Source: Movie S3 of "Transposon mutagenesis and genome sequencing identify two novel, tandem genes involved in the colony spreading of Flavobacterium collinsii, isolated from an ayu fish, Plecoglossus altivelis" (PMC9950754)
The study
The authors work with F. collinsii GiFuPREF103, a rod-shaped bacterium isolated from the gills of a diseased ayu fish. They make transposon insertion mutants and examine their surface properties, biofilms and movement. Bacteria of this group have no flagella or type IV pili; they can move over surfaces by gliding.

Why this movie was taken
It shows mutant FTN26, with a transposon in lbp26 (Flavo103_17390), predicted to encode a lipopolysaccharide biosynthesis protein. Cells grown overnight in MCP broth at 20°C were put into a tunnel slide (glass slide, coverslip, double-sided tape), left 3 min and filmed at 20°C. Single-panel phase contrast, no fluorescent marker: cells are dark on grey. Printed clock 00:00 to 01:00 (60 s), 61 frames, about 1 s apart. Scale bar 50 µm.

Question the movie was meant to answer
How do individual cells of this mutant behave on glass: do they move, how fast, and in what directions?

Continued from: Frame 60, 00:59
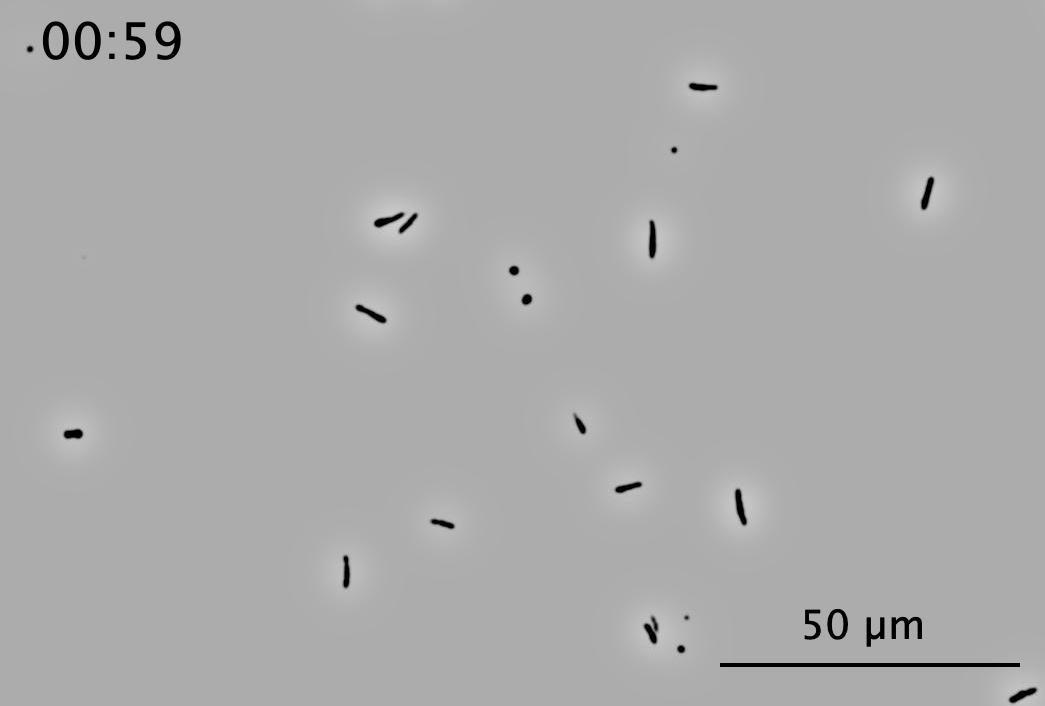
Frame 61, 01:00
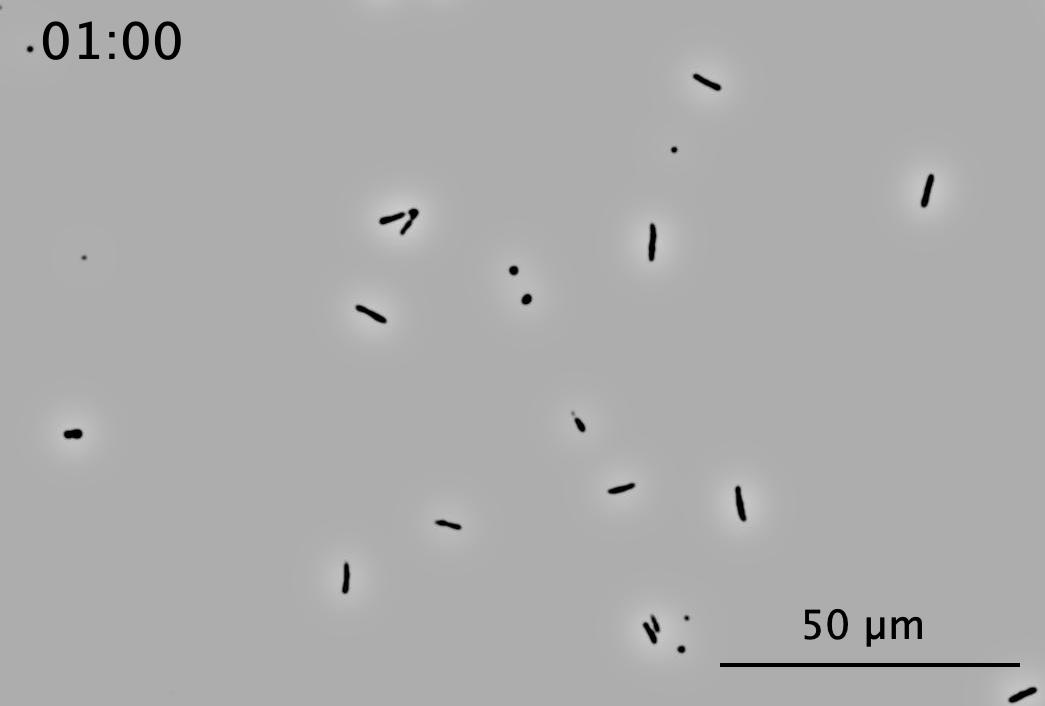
In the last second, FTN26 cells still change drive independently. The lower central-right rod speeds up again to about 1.2 µm/s. In the lower-left pair, the right rod leaves its near-stall and both cells slide along their own axes at roughly 1.1 µm/s, while the far-right rod drops to about 0.5. The topmost rod turns some 25° around one nearly fixed pole, probably with few adhesins gripping elsewhere.

The left rod of the upper-left pair advances about 0.6–0.9 µm, and its thin leading tip probably reaches over its neighbour's upper pole, where a dense knob and pale gaps appear together. Overlap explains this better than division.

The upper central-right cell keeps its body in place while its tip fades to a separate speck, too quickly for division and more likely from tilt. The bottom cluster again resolves into two separate rods, and the round bodies and stout cell never travelled, so gliding is widespread but not universal.

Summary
*F. collinsii* glides without flagella or pili. In *F. johnsoniae*, a proton-powered motor carries adhesins along the cell surface (PMC8986121), and gripping the glass drives the body along its long axis. FTN26 probably keeps such a motor, since rods slide lengthwise by 00:02. Neighbours move in opposite directions (00:05–00:21), which rules out simple flow. Each cell switches between gliding, stalling, reversing (00:03, 00:11, 00:21, 00:43, 00:55) and swinging about one pole (00:08, 00:14, 00:34, 00:53–00:59), probably as adhesin grip changes. Swinging rods can regain traction, sometimes with the other pole leading (00:22); one beside the bottom cluster resumes steady gliding at 00:47–00:50. The top pair meets at 00:11, crosses and separates by 00:21, and the upper-left rods also meet and part, so contacts are transient. Pale gaps that close within seconds fit tilt better than division, which was never confirmed. The round bodies, stout cell, bottom-right rod and lower rod of the first V never travel.

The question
The movie answers this clearly for whether cells move and in which directions, but only approximately for speed. Most FTN26 rods glide, commonly at about 0.5–1.5 µm/s while moving (median about 0.8), with no shared heading. The 00:00, 00:14, 00:30, 00:47 and 01:00 frames show it: the far-right rod nets about 44 µm in 60 s (0.7 µm/s), and the long rod about 45 µm in the opposite lateral direction by 00:47 (nearly 1 µm/s). Reversals and pivots need the consecutive frames. About fifteen rods at 1 s sampling cannot give a precise population speed. In the matching wild-type movie, measured the same way, rods glide faster (median about 1.3 µm/s) and move in about 93% of one-second steps, against 56% here; they are also longer (about 7 versus 5 µm). With one field per strain and no complemented strain, this difference cannot yet be credited to lbp26.

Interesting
1. Single rods alternate between gliding and pole-anchored swings, some of 180° (00:14, 00:34). Grip may shrink to one pole while the motor runs. The behaviour is clear; motor drive rather than Brownian swinging is uncertain. Fast filming with and without a proton uncoupler, in mutant and wild type, would test this.

2. Cells differ in persistence. The far-right and long rods cross large distances with almost no backtracking, while the lower central-right rod covers some 35 µm of path besides its swings yet ends only about 3 µm from its start. Reversal and pivot rates, perhaps linked to cell length, may control spreading. The contrast is certain; the length link is a guess. Tracking hundreds of cells by length would test it.

3. Some cells stay fixed all minute, including normal-looking rods. They may be dead, unpowered or too firmly attached; the round bodies may be upright rods. Immobility is certain, its cause unknown. Viability and membrane-potential dyes, adhesin labelling and focal stacks could separate these possibilities.

